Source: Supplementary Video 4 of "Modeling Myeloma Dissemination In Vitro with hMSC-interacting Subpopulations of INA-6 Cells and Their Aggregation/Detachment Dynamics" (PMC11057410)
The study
The authors co-culture the human myeloma cell line INA-6 with primary human bone marrow-derived mesenchymal stromal cells (hMSCs, from hip arthroplasty patients without myeloma). They film the co-cultures to study how myeloma cells interact with stromal cells and with each other.

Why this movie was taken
It belongs to the time-lapse recordings of INA-6 cells on a confluent hMSC layer (INA-6:hMSC seeding ratio 4:20), in which individual cells were followed. The view is a single greyscale transmitted-light panel; no fluorescence is visible in the two frames checked. The hMSCs were stained with PKH26 for live imaging. No IL6 was added to the co-culture. Images were acquired every 15 min for up to 63 h in the full recordings; the printed clock here runs from 0 to 960 min. Scale bar 20 µm. The supplied caption gives only the video number, and it is not certain that the clip is one uninterrupted sequence.

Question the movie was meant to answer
How do INA-6 cells and any daughter cells behave over time, relative to each other and to the hMSC layer?

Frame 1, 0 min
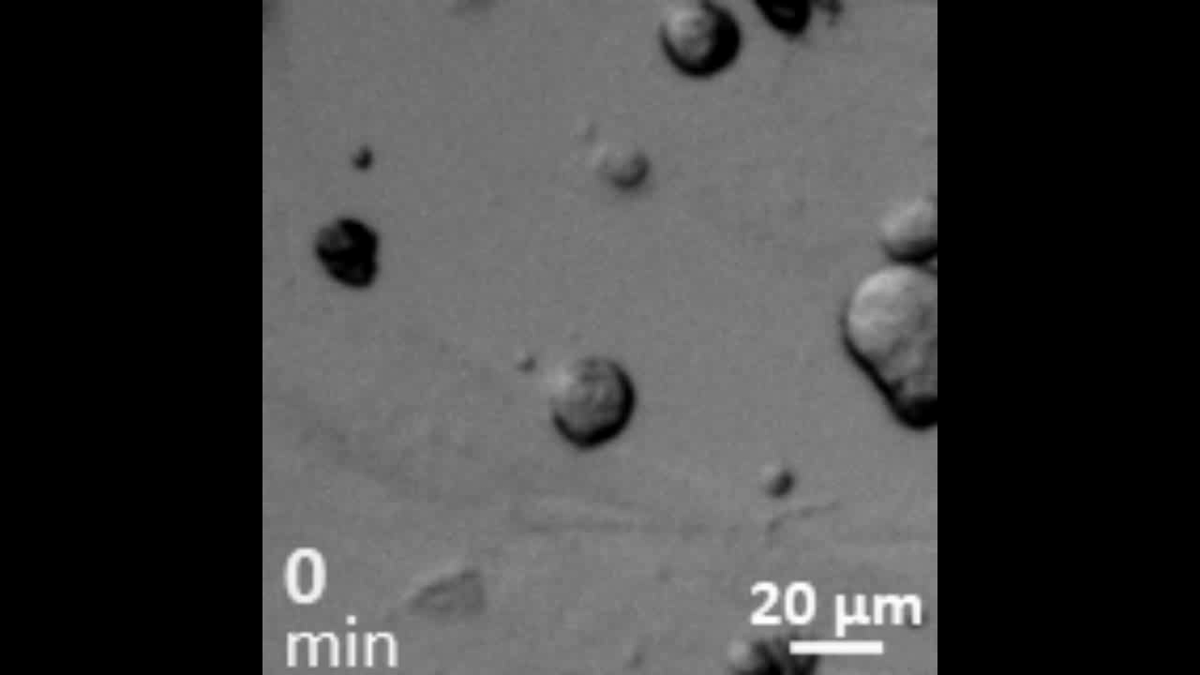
The system pairs INA-6 myeloma cells with bone marrow stromal cells, a small model of the niche that holds and feeds plasma cell tumours. INA-6 cells on their own depend on IL6, and none was added here, so survival signals must come largely from the hMSCs. These need not be IL6 alone: in co-culture with marrow stromal cells INA-6 survival is reported to be independent of IL6 (PMC4081546), so contact and other stromal factors probably contribute. The experiment asks whether an INA-6 cell and its daughters stay on the stroma, stick to each other, or let go, the last being a possible first step in dissemination.

At the start, the INA-6 cells are sparse and mostly single. One round cell, about 18 µm across with a smooth edge and textured interior, sits alone near the centre and looks viable. At one side, a larger elongated body, probably one big cell or two pressed together, touches a smaller round neighbour, so some homotypic contact may already exist. The hMSCs are spread so thin that only faint ridges betray them, and a still image cannot show which INA-6 cells are firmly attached. A shrunken, dense, irregular cell is probably dying or dead, as may be a second dense, ragged body at the upper edge, and the small spheres may be apoptotic fragments. No cell is clearly dividing.

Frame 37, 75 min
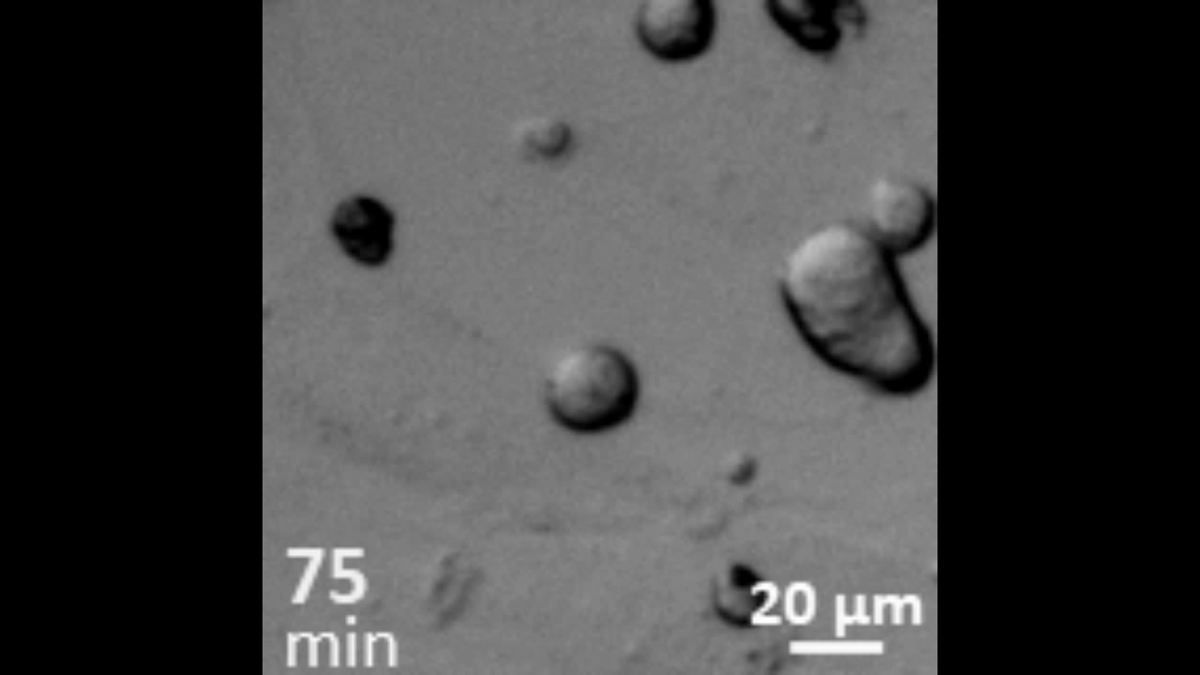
The INA-6 cell near the centre stays almost in place on the stroma while its outline goes from slightly uneven to nearly circular and its interior becomes smoother. This could be early mitotic rounding, in which cortical actomyosin tension and osmotic pressure make a cell spherical, but a small focus change could look similar. No furrow or daughter is present.

The large elongated body is more active. It rounds into an oval by 45 min, then moves inward about 10 µm and stretches to roughly 40 by 20 µm, probably by actomyosin-driven shape change. No dividing border appears along it, which favours one large cell over two, though its identity remains uncertain. Its smaller neighbour separates by a few micrometres, then the two touch again by 60–75 min, so the contact seen at the start was not stable.

The shrunken, probably dead cell also shifts several micrometres, so small displacements alone do not prove active migration.

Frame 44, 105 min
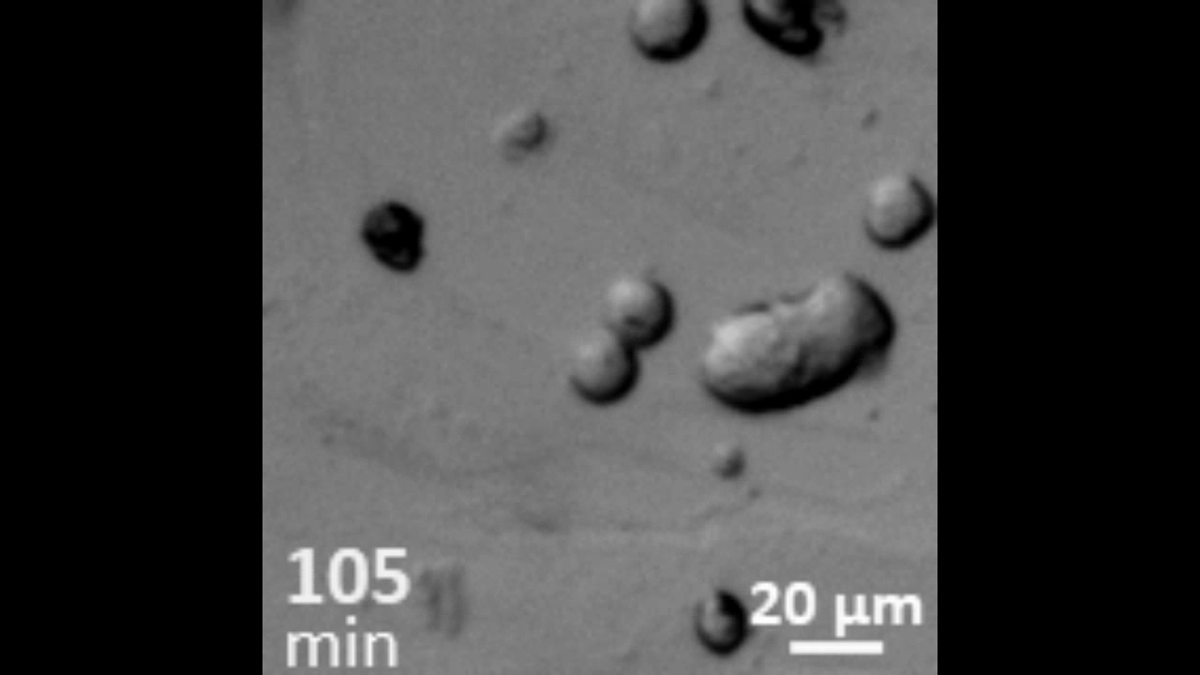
The INA-6 cell near the centre divides, which supports the earlier reading of mitotic rounding. Between 75 and 90 min the single sphere, about 19 µm across, is replaced by two adjoining cells. By 105 min each is about 14–15 µm wide, close to what halving the volume predicts, so a passing cell joining it is unlikely. The furrow itself fell between time points; in other animal cells an actomyosin ring closes it within minutes. At 90 min one daughter carries a thin projection and a faint flap, probably cortical blebbing or brief respreading after cytokinesis. By 105 min both are smooth and round, still touching, perhaps through a midbody bridge, adhesion molecules or both. Lasting attachment cannot be judged yet.

The large body leaves its small neighbour by 90 min, then bends and turns to within roughly 6 µm of the daughters without touching them. Its changing lobes and ruffled edge suggest active cortical remodelling, and it remains undivided.

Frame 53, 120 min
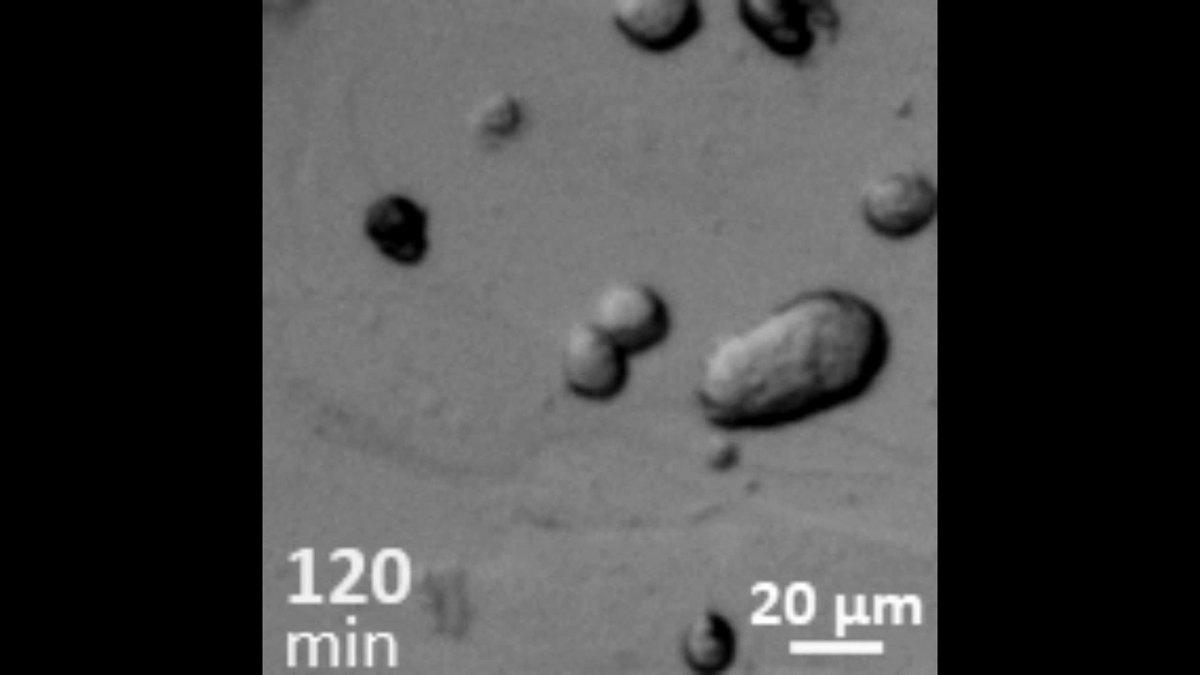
The two daughters stay against each other and do not separate. Their centres remain about 14 µm apart, perhaps 1 µm closer than before, and the junction looks broader as the lower daughter narrows and lengthens beside its sister. In other cells, adhesion molecules can widen such a contact while cortical tension relaxes after division. Here that is only a guess: one daughter may simply be tilting partly over the other, and a midbody could still tether them. Fifteen minutes of contact does not yet show durable adhesion.

The large body undoes its bend: the notch along its side and the flap at its far end disappear, leaving a smooth capsule about 45 µm long, with a small fold at its narrower end. This reversal suggests a pliable cortex that is still remodelling, without a division. It comes no closer to the daughters, and the gap to its former neighbour roughly doubles, so their earlier touching again looks transient.

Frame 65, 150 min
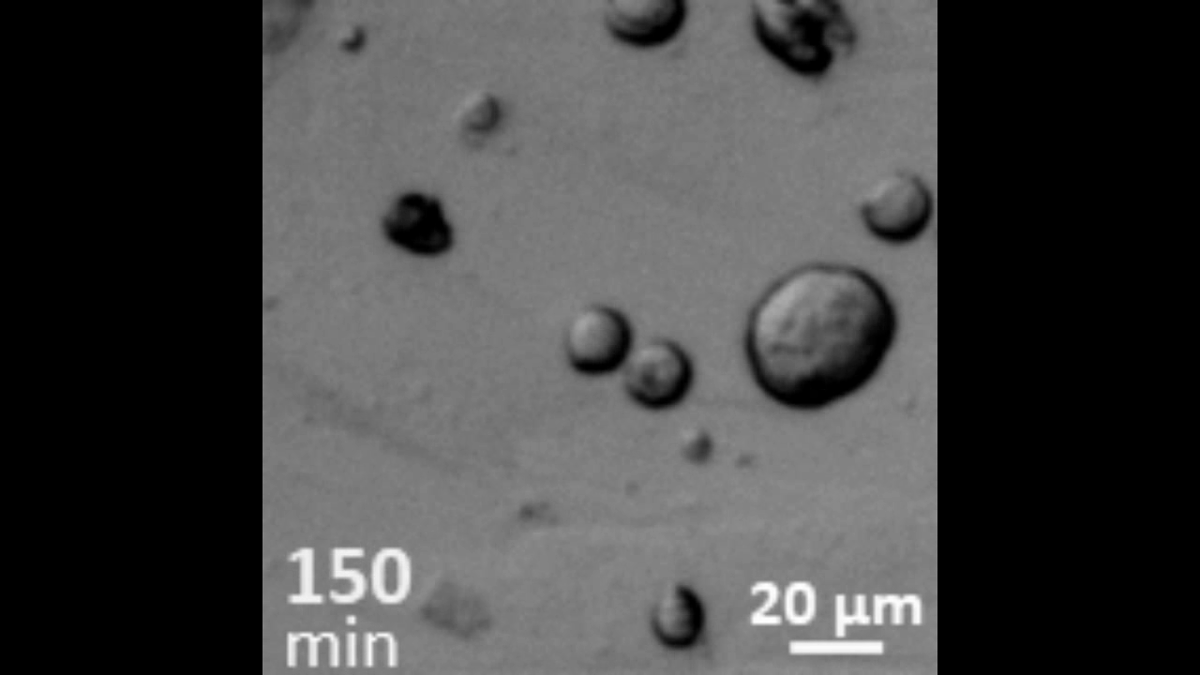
One daughter rolls around the other, which barely moves. After keeping almost the same orientation to 135 min, the pair's axis turns by roughly 70° by 150 min. The simplest match between the two time points leaves one daughter within about 1 µm of its place while the other travels about 16 µm over its surface; an exchange in which both move is possible but needs a longer path for the pair as a whole. The still daughter is therefore probably gripping the hMSC layer, while its sister is held mainly by the sister contact. The cells are round, about 14 µm wide, with centres about 15 µm apart, so a midbody or a small adhesive patch could act as a hinge. Because the probably dead cell also shifts and turns, passive forces such as fluid motion could push the loose daughter.

The large body rounds up again: it shortens by 135 min, then absorbs its terminal fold to become a nearly round cell about 31 µm wide. Cortical contraction with loss of substrate grip probably drives this, with little need for swelling. Mitotic rounding is possible, but it rounded earlier without dividing. Its size leaves a loosely attached stromal cell or giant myeloma cell possible.

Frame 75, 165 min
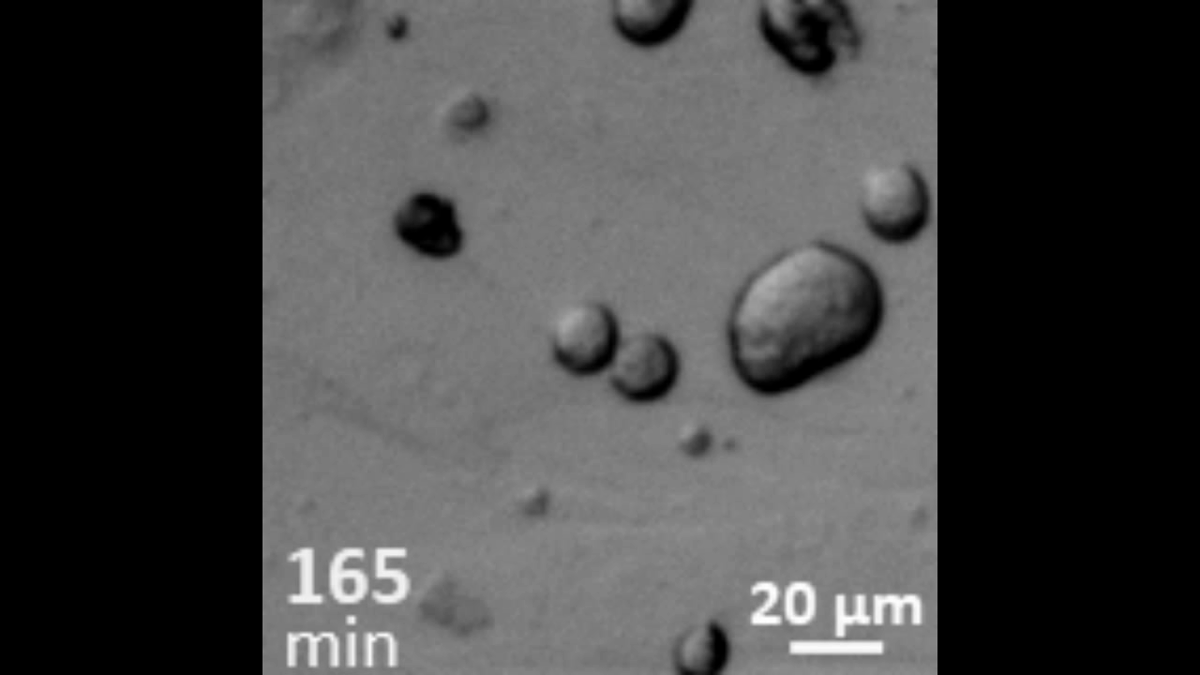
The two daughters hold together through this interval, and the fast reorientation of the previous step does not continue. Both move about 3 µm in the same direction, their centres stay about 14–15 µm apart, and the pair's axis changes by only about 5°. Moving as a unit favours a real link, perhaps a midbody, adhesion molecules or both, over chance proximity. It does not show active crawling: the probably dead cell shifts about 2 µm the opposite way and small debris also moves, so local fluid motion or the living hMSC layer beneath could carry them.

The large body gives up its round shape within 15 min, becoming a bean about 37 by 25 µm with one flattened side. This loss of rounding without a furrow weakens the mitotic reading and fits repeated cycles of cortical contraction and relaxation. It shifts about 5 µm toward its former neighbour, but touches neither that cell nor the daughters.

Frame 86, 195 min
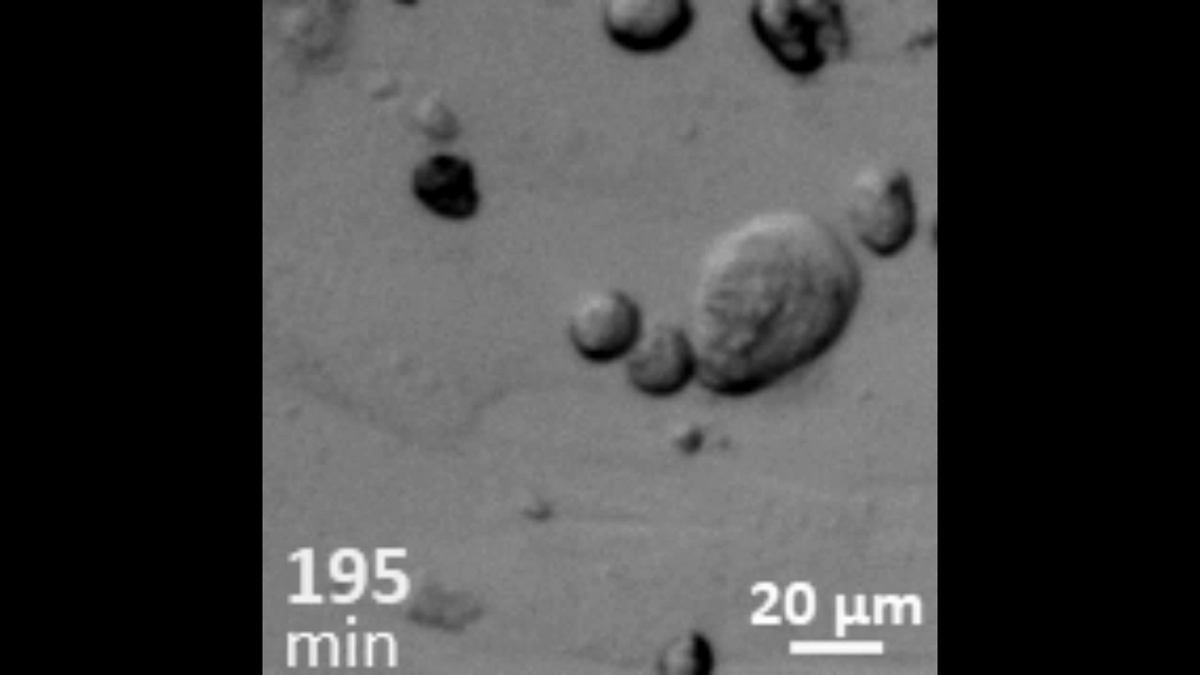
The large body begins to swell. Its outline expands from about 37 by 25 µm to roughly 42 by 32 µm, which would mean well over half as much volume again if it stays plump, far too fast for growth. At the same time its thick, high-contrast rim fades along much of its edge and its interior turns finely granular, as expected if water enters and dilutes the cytoplasm. Its outline stays smooth and convex, with no ruffled edge or lamella, so respreading of a stromal cell on the layer is possible but less likely.

The large body meets its former neighbour by 180 min and leaves a narrow gap by 195 min, another brief touch. In that second step it reaches or nearly reaches the closer daughter. Both sides close the gap of over 10 µm, so whether they adhere is open. The neighbour meanwhile turns from round to irregular with a pale bulge, probably cortical blebbing.

The daughters travel 4–6 µm in that step and stay about 15 µm apart, strengthening the case for a real link. The probably dead cell moves about 9 µm, so passive transport remains likely.

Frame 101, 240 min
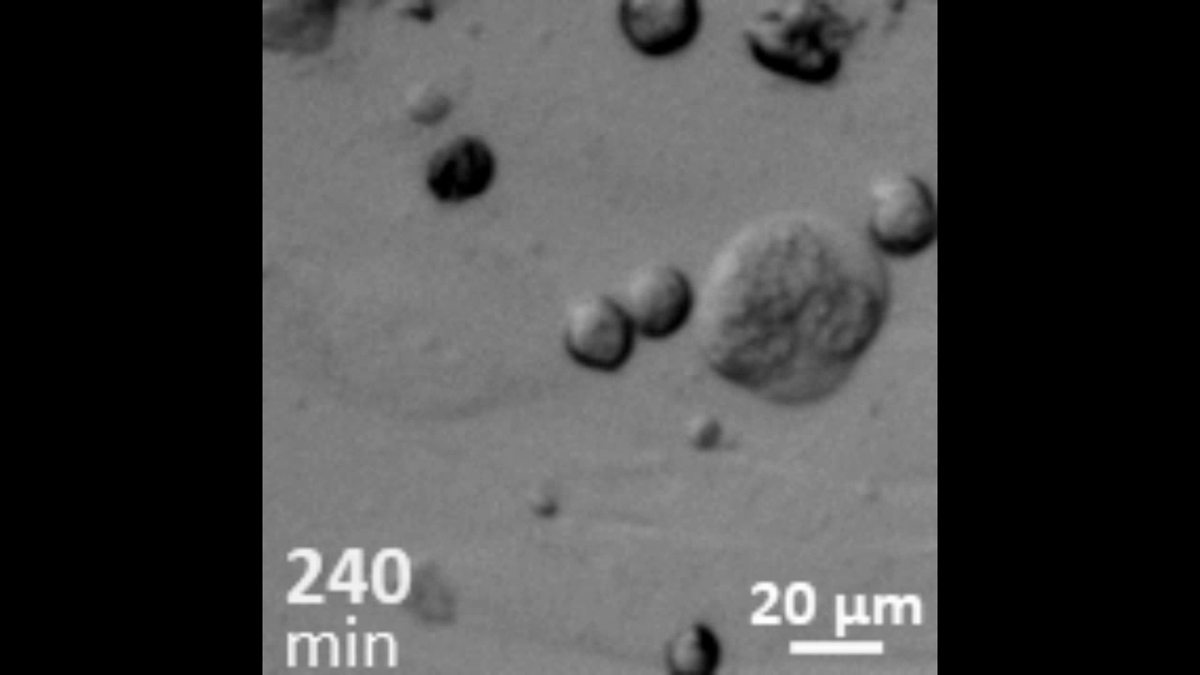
One sister stays put while the other swings around it, as expected if only the first grips the stroma. Their centres remain about 15 µm apart, but the pair's axis turns by roughly 50° by 210 min, partly back by 225 min, then out again. The outer sister moves no more than about 3 µm in any step, the inner one up to about 12 µm, so the junction acts like a hinge: a midbody or a small adhesive patch. The inner sister's contact with the large body does not last; a gap of 2–3 µm separates them at 240 min.

The large body rounds out to about 41 µm across. By 225 min a smooth, pale lobe pushes beyond its granular interior, then persists, and the last of its dark rim fades. A large bleb on a swelling, failing cell explains this better than spreading with a thin lamella, because the lobe is round and bulges free of the granular contents. Its smaller neighbour meets it by 210 min and stays against or very near it, the longest encounter yet. That neighbour goes from lumpy to smooth and bulges again by 240 min, suggesting reversible blebbing rather than steady collapse.

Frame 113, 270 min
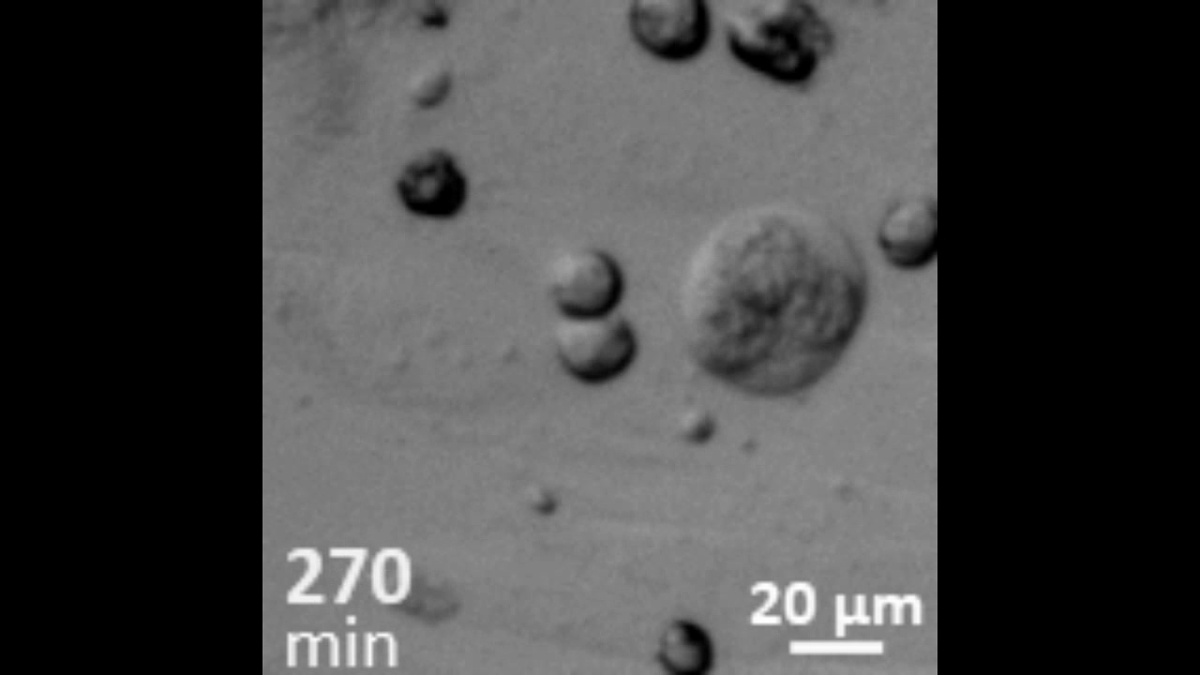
The rolling sister climbs around its still partner. By 255 min the inner sister has apparently swung about 75° around the outer one, travelling some 18 µm while the outer one shifts less than 2 µm, and it ends about 11 µm from the large body by 270 min. Their centres stay about 14–15 µm apart, and the new orientation then holds. Such one-sided motion again suggests that one sister is anchored to the stroma and the other hangs on it through a midbody or small adhesive patch. At 270 min the lower sister looks wider and flattened against its partner; this may be a broader contact, or overlap through tilt.

The large body is about as big as before, roughly 40 µm, and its lobe now blends into a rounder, pale-rimmed outline around two or three granular masses. Swelling has paused, which fits a failing cell near the limit of its membrane at least as well as a spread one. Its neighbour rounds up by 255 min, then leaves a gap of about 3 µm by 270 min, so their longest encounter is also reversible. The probably dead cell shifts about 8 µm and turns, so passive forces could be what drives the roll.

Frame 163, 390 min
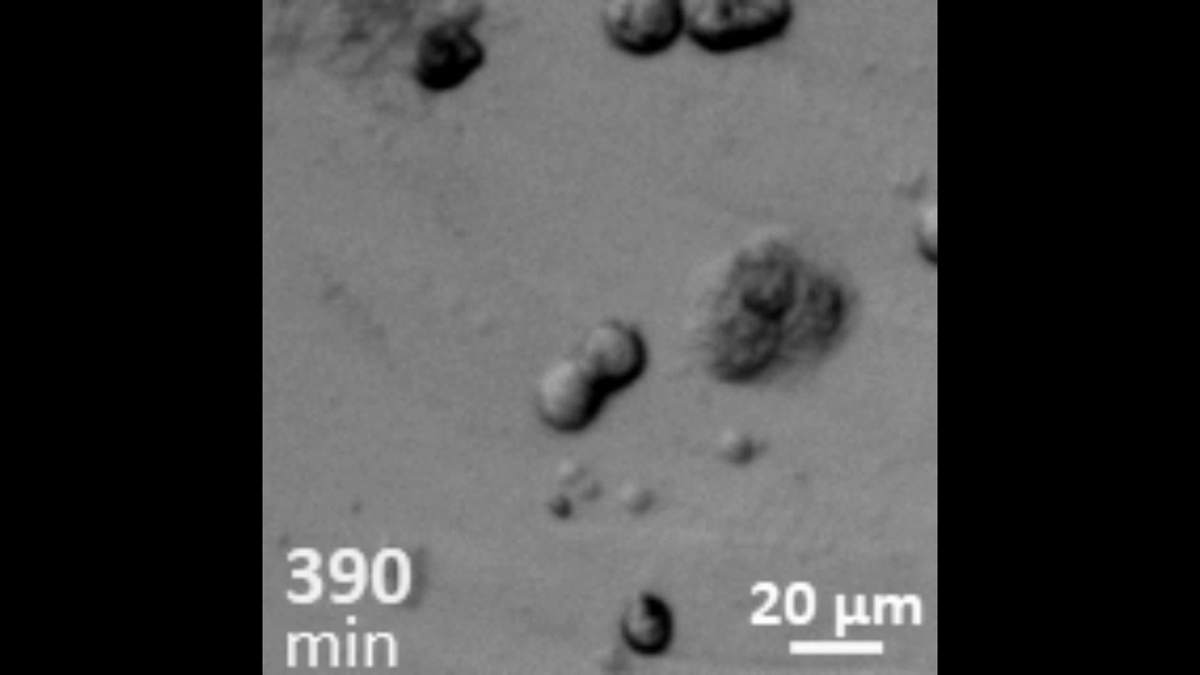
The large body almost certainly loses its plasma membrane integrity, so the pale lobe was ballooning in a failing cell. Its smooth boundary, still about 40 µm across at 300 min and fading at 315 min, is gone by 330 min, leaving a ragged, granular remnant about 33 µm wide whose shape barely changes to 390 min. Collapse within 30 min followed by stillness fits osmotic rupture: fluid escapes while nucleus and organelles stay behind. The trigger and cell type remain unknown.

The rolling sister carries on around its partner in the same direction, about 135° between 270 and 315 min, in steps of 10–13 µm while the partner shifts 3 µm or less. It is now on the side away from the remnant, so the still sister has become the inner one. From 330 min the roll reverses and rocks. At 375 min the rolling sister lies partly over its partner, its rim unbroken across it and their centres only about 10–12 µm apart; by 390 min they are 12–14 µm apart. A cell that circles and mounts its sister is not firmly held by the hMSC layer, yet the pair is intact five hours after division. Adhesion molecules or a persistent bridge could hold them. The shrunken cell drifts about 30 µm, so passive forces still operate. Small spheres appear below the sisters; their source is not visible.

